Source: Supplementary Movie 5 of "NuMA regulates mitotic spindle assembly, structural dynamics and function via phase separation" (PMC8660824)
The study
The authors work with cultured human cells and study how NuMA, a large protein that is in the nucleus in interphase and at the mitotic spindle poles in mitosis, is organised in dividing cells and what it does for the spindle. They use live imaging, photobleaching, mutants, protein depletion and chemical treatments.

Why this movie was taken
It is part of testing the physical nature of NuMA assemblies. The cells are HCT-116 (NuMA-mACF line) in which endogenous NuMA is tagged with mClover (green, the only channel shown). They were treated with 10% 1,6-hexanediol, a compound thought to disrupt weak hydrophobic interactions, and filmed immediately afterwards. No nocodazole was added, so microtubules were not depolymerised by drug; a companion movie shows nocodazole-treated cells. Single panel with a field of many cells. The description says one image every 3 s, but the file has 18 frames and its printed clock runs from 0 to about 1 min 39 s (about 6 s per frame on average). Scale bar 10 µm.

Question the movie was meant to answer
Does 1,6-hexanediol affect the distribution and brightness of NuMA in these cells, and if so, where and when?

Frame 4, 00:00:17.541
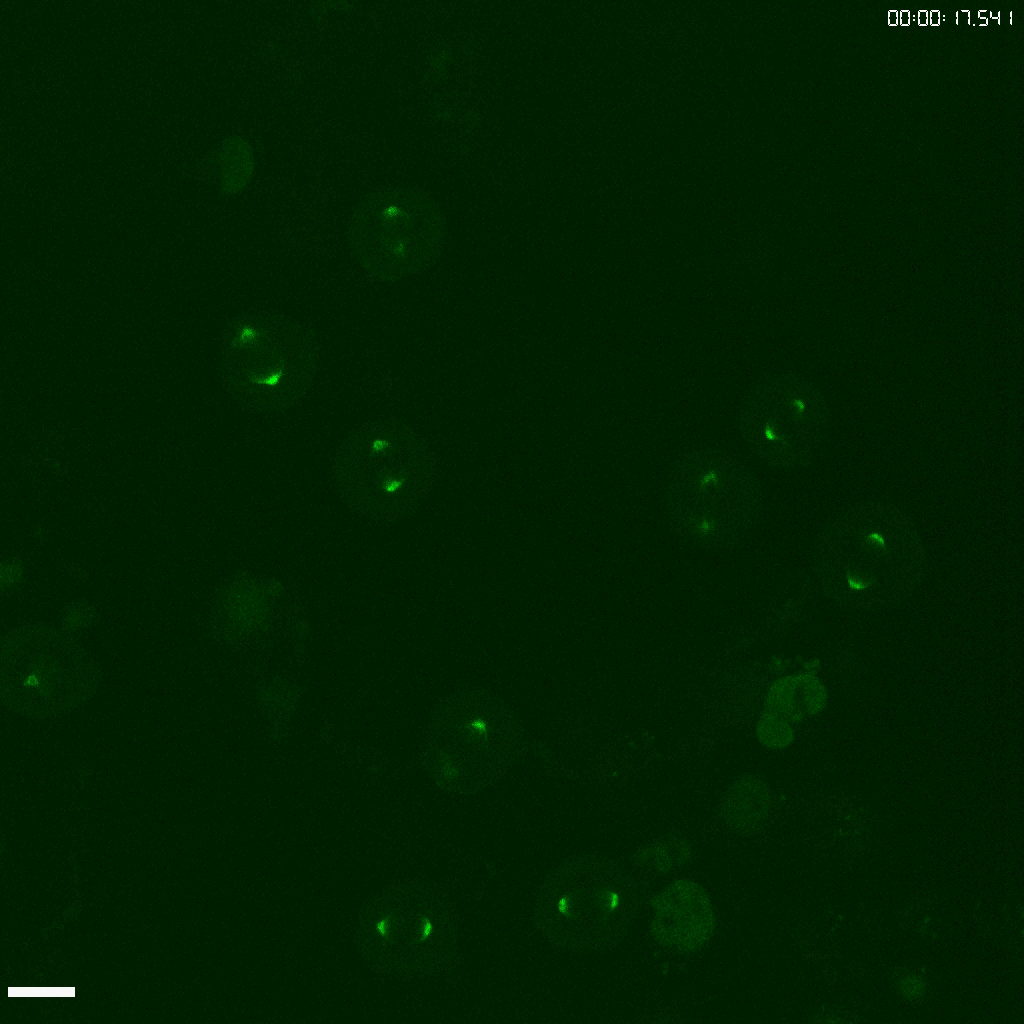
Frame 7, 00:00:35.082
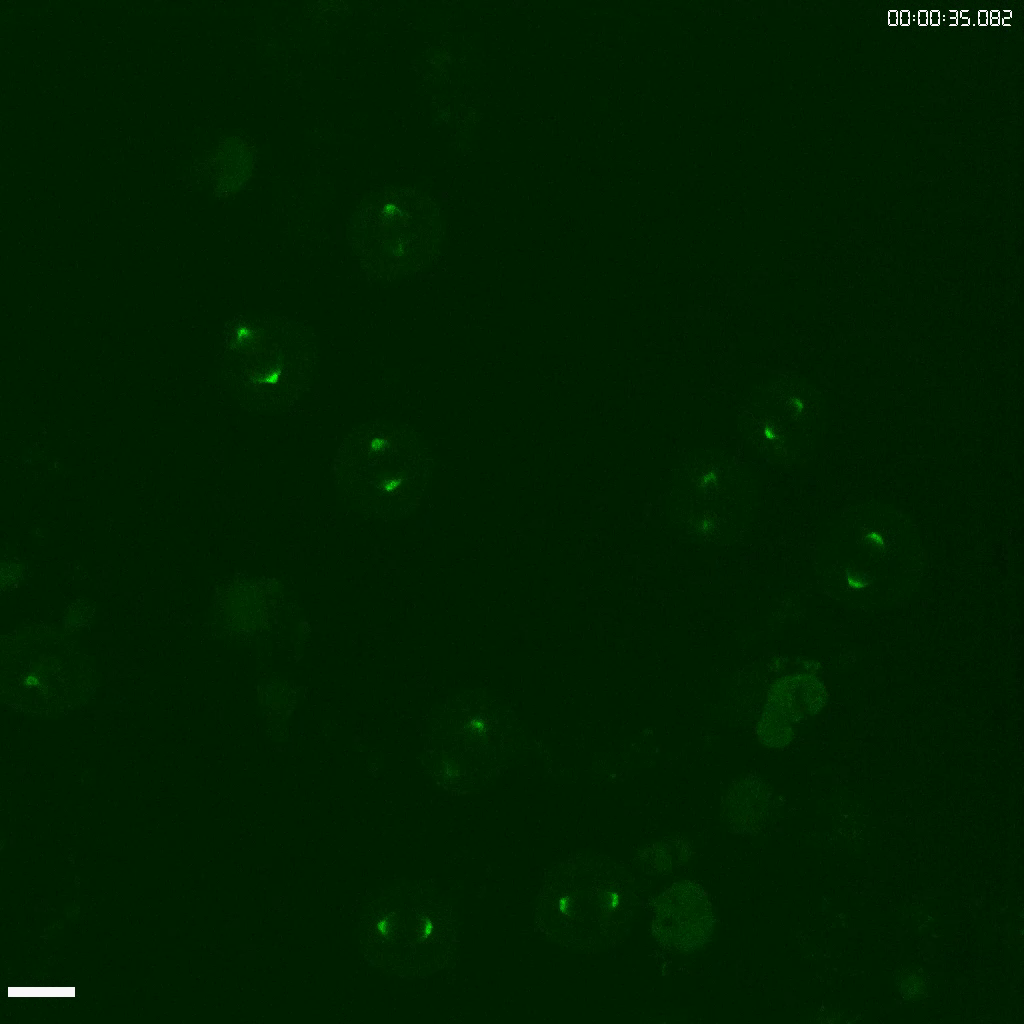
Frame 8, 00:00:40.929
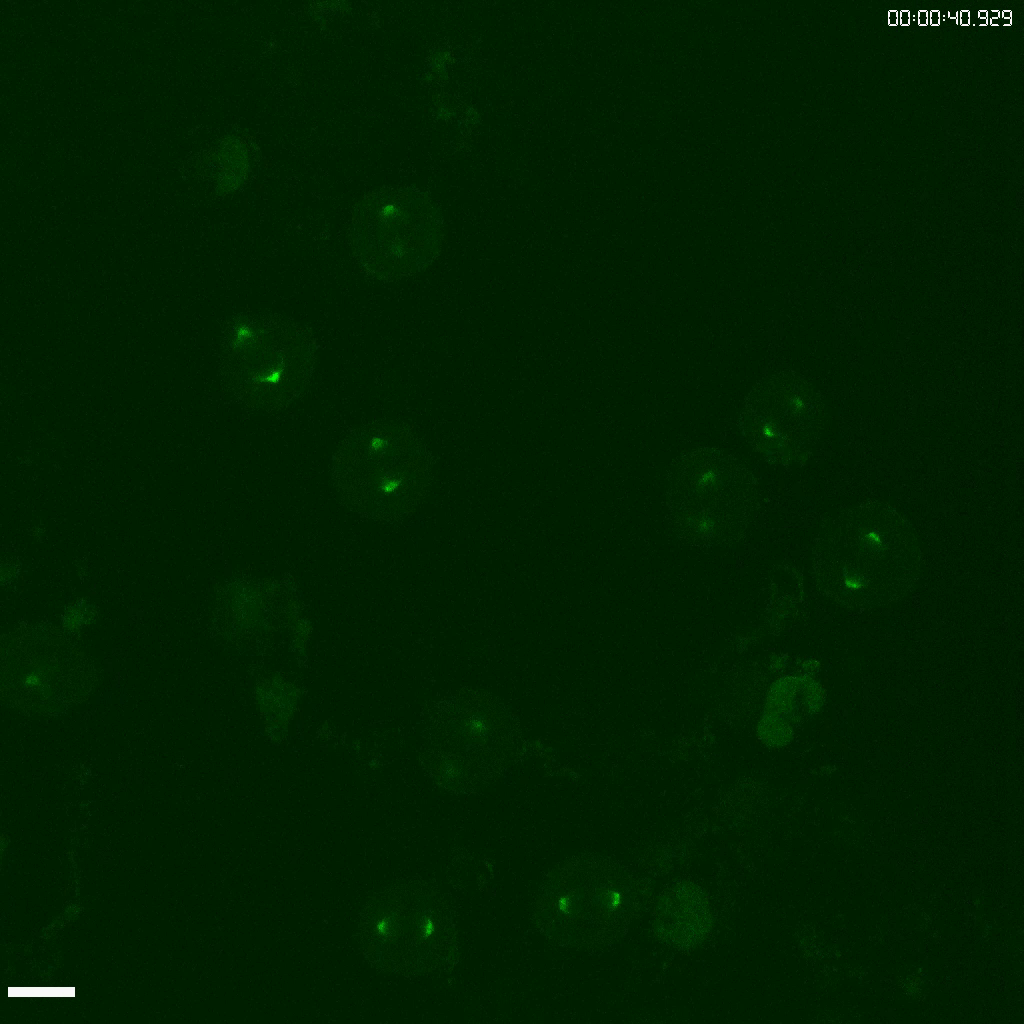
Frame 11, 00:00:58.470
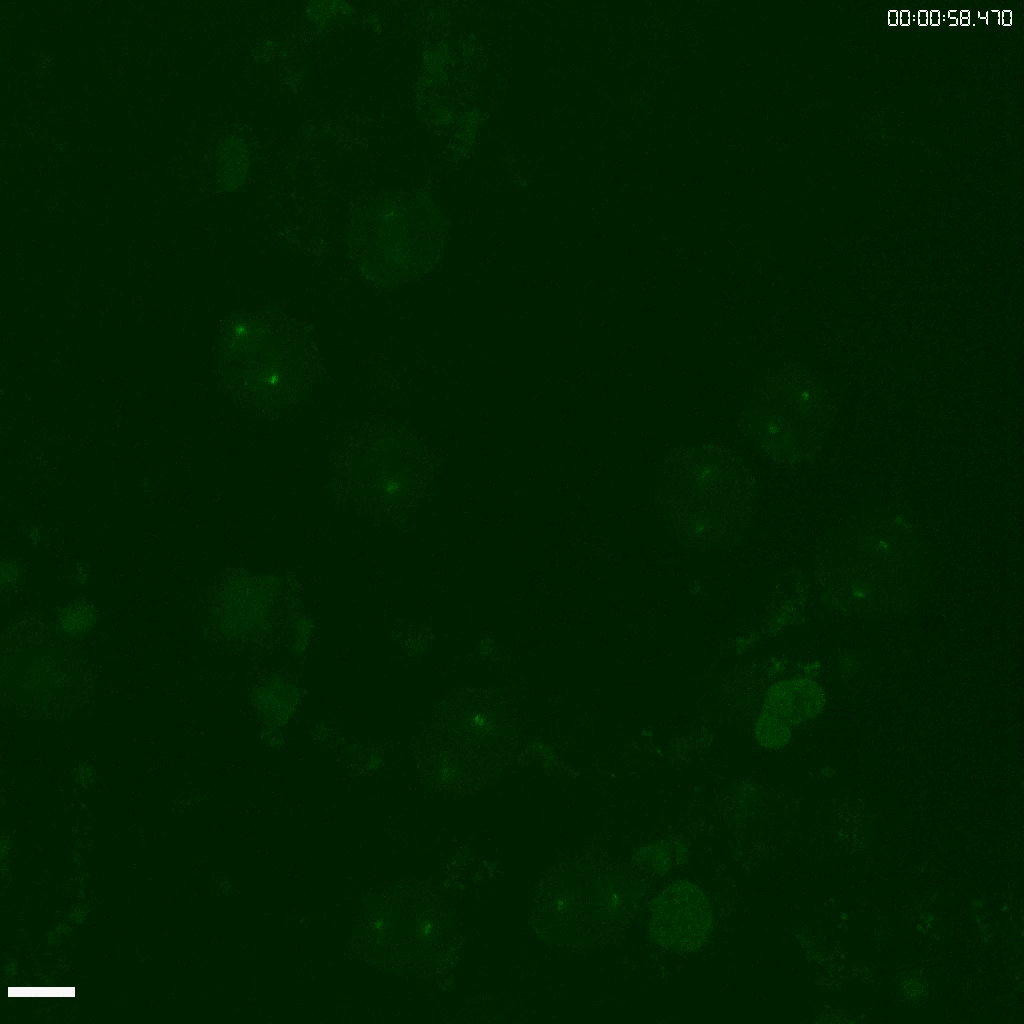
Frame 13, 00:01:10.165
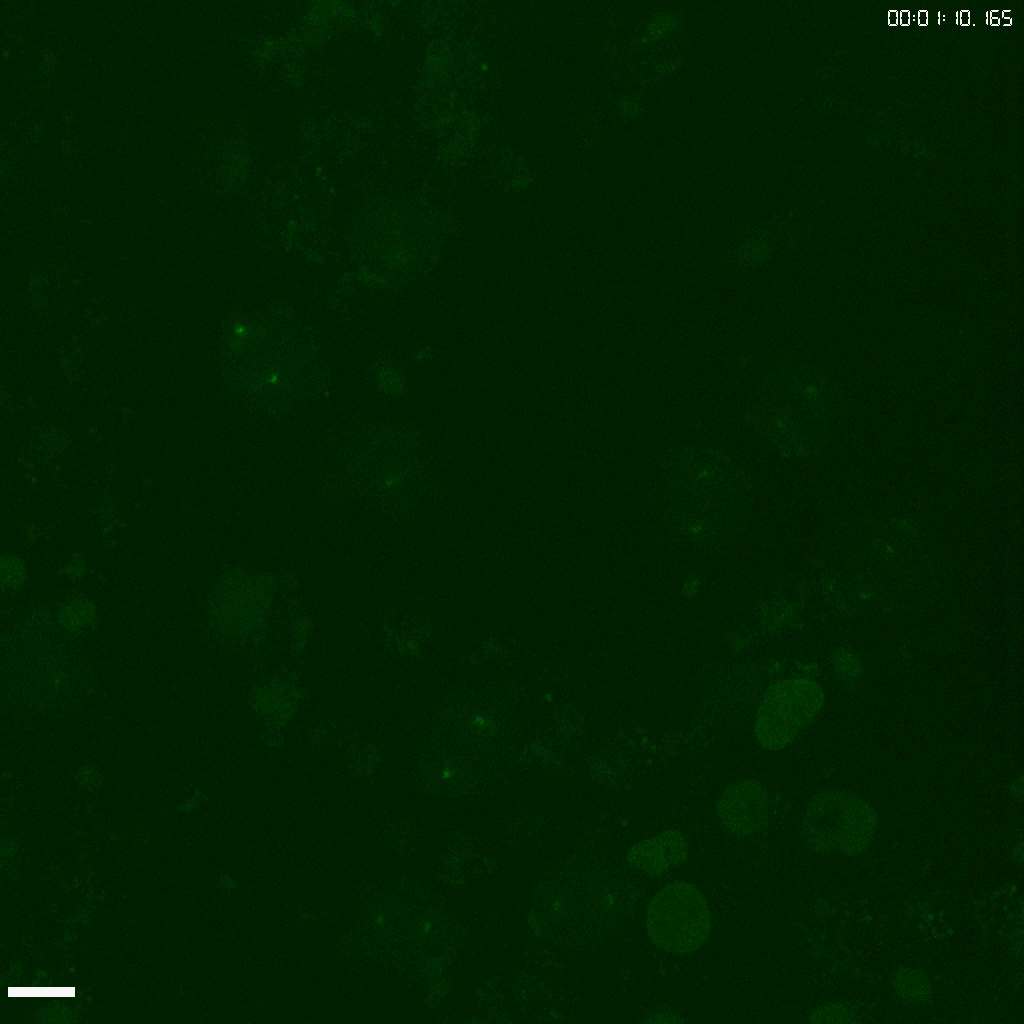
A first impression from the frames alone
Several compartments change together at frame 8, so the lag may be drug arrival, not slow dissolution. Frames: little except gradual fading occurs for about 35 s. Within one or two frames, caps soften in most mitotic cells, the mitotic haze and folded nucleus brighten, some nuclei nearly vanish, and irregular material appears between cells. Inference: unrelated compartments and widely separated cells starting together point to a common trigger, such as the drug front reaching the imaged cells, osmotic shock, or a mechanical focus jump. If it is drug arrival, the true latency of NuMA loss is only about 6-12 s, and persistence through frame 7 says nothing about resistance. This revises the early notes, which treated that persistence as evidence against weak contacts.

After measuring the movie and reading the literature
The drug probably reached these cells late
In a film meant to show hexanediol dissolving the protein NuMA, most dividing cells only fade for about 35 seconds and then all change within one or two frames together with some resting nuclei, which suggests, but does not prove, that the drug or the jolt of adding it arrived late.

The cause could not be tested: the paper offers no vehicle addition, arrival dye, addition log or z-stack, and the one test available, a search for a sweep of onset, was negative but would miss most sweeps under 12 s.

What is seen is clear. NuMA caps look stable for 35 s, fading 1-5% per frame in 9 of 10 mitotic cells, about as an interphase nucleus fades. One cell declines from frame 3. Caps then fall below trend in 6 of 10 cells at frame 8 and in all 10 at frame 9, with a half-time of about 11 s. At frame 8 the diffuse signal steps up in 10 of 10 cells, by a median of 31%, against a steady background. Total signal rises in 10 of 10 while caps fall in 9, so NuMA leaving the caps is not the whole source.

Other compartments change too, less uniformly than first described. Of five interphase nuclei, four shrink in outline and one nearly vanishes and returns; only two brighten clearly, and three later exceed their starting area by 15-20%. Texture between cells sharpens in three of four patches.

Late arrival of an effective dose remains the favoured cause, at about 60%. The movie with nocodazole reaches half-loss at 20 s in its 16 scored cells rather than about 50 s, which fits hand addition; yet 7 of the 16 lose signal at its second frame, so it is not a clean repeat, and its haze rises only slightly. An osmotic shock would fit the nuclei, but mitotic outlines do not shrink: 7 of 9 enlarge. A focus shift probably contributes. It is unlikely to be the only cause, because cap loss continues for about 30 s and does not reverse when nuclei return. A shared delay inside cells with the drug present from the start is not excluded.

The safe conclusion is limited to this movie: persistence of caps through frame 7 should not be used as evidence for or against weak contacts, because the time of exposure is unknown.

The paper reports loss within 60 s and shows two stills; legends of all supplementary figures mention no lag, though the supplementary panels could not be displayed. Smaller nuclei under hexanediol are known over minutes (PMC8369800). What is left is a seconds-scale timing problem, most likely an experimental artefact.

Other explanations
1) Focus or stage jump as sole cause, about 20%. FOR: 1 of 5 nuclei vanishes and returns, texture sharpens in 3 of 4 patches, shifts of 1-5 px begin around frames 8-9 in several cells, larger outlines in 7 of 9 mitotic cells. AGAINST: cap loss continues for about 30 s and does not reverse when nuclei return; edge contrast of mitotic cells is unchanged, 0.82 to 0.87. As a contributor: about 75%. 2) Drug present from frame 1 with a shared threshold inside cells, about 17%: the paper says only 'immediately after the treatment' (legend), which fits; the different Movie 6 delay weakly opposes it. 3) Gain or compression artefact, about 3%: background constant, haze above frames 2-4 in 10 of 10. 4) NuMA released from caps as the only haze source: rejected, totals rise in 10 of 10. 5) Bleaching: fits frames 1-7 only.

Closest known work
Nearest opened: PMC8369800. Same: hexanediol reduces nuclear volume, and it cites cell shrinkage and loss of membrane integrity. Differs: sizes reported after 10 and 30 min, mouse ES cells, pre-mixed warmed medium, no arrival lag. Left as new: only the seconds-scale timing in this movie, cause untested. PMC8660824 (opened; source): endpoint only. PMC7898662 (opened): 10% hexanediol immobilises chromatin; no arrival time in the passages read. PMC12669695 (opened): criticises hexanediol evidence for NuMA phase separation on specificity, not timing. PMC7948595 and PMC8649806: abstracts only. The search for addition or focus artefacts found nothing relevant.

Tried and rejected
Onset sweep: none, underpowered. Mitotic shrinkage: came out against (7 of 9 enlarge). Movie 6 haze step: not reproduced. Whole-field lateral jump in Movie 6: at most 2 px, at frames 4-5. Gain step: rejected. Cap release as sole haze source: rejected. Sigmoid fit for cell (472,741) unreliable (37.8 +- 5.3 s), so that cell is outside the timing statistics but inside the counts. Wording corrected from my first draft: nuclei do not generally brighten (2 of 5), and Movie 6's quiet phase is not clean. Failed or partial scripts: checks.

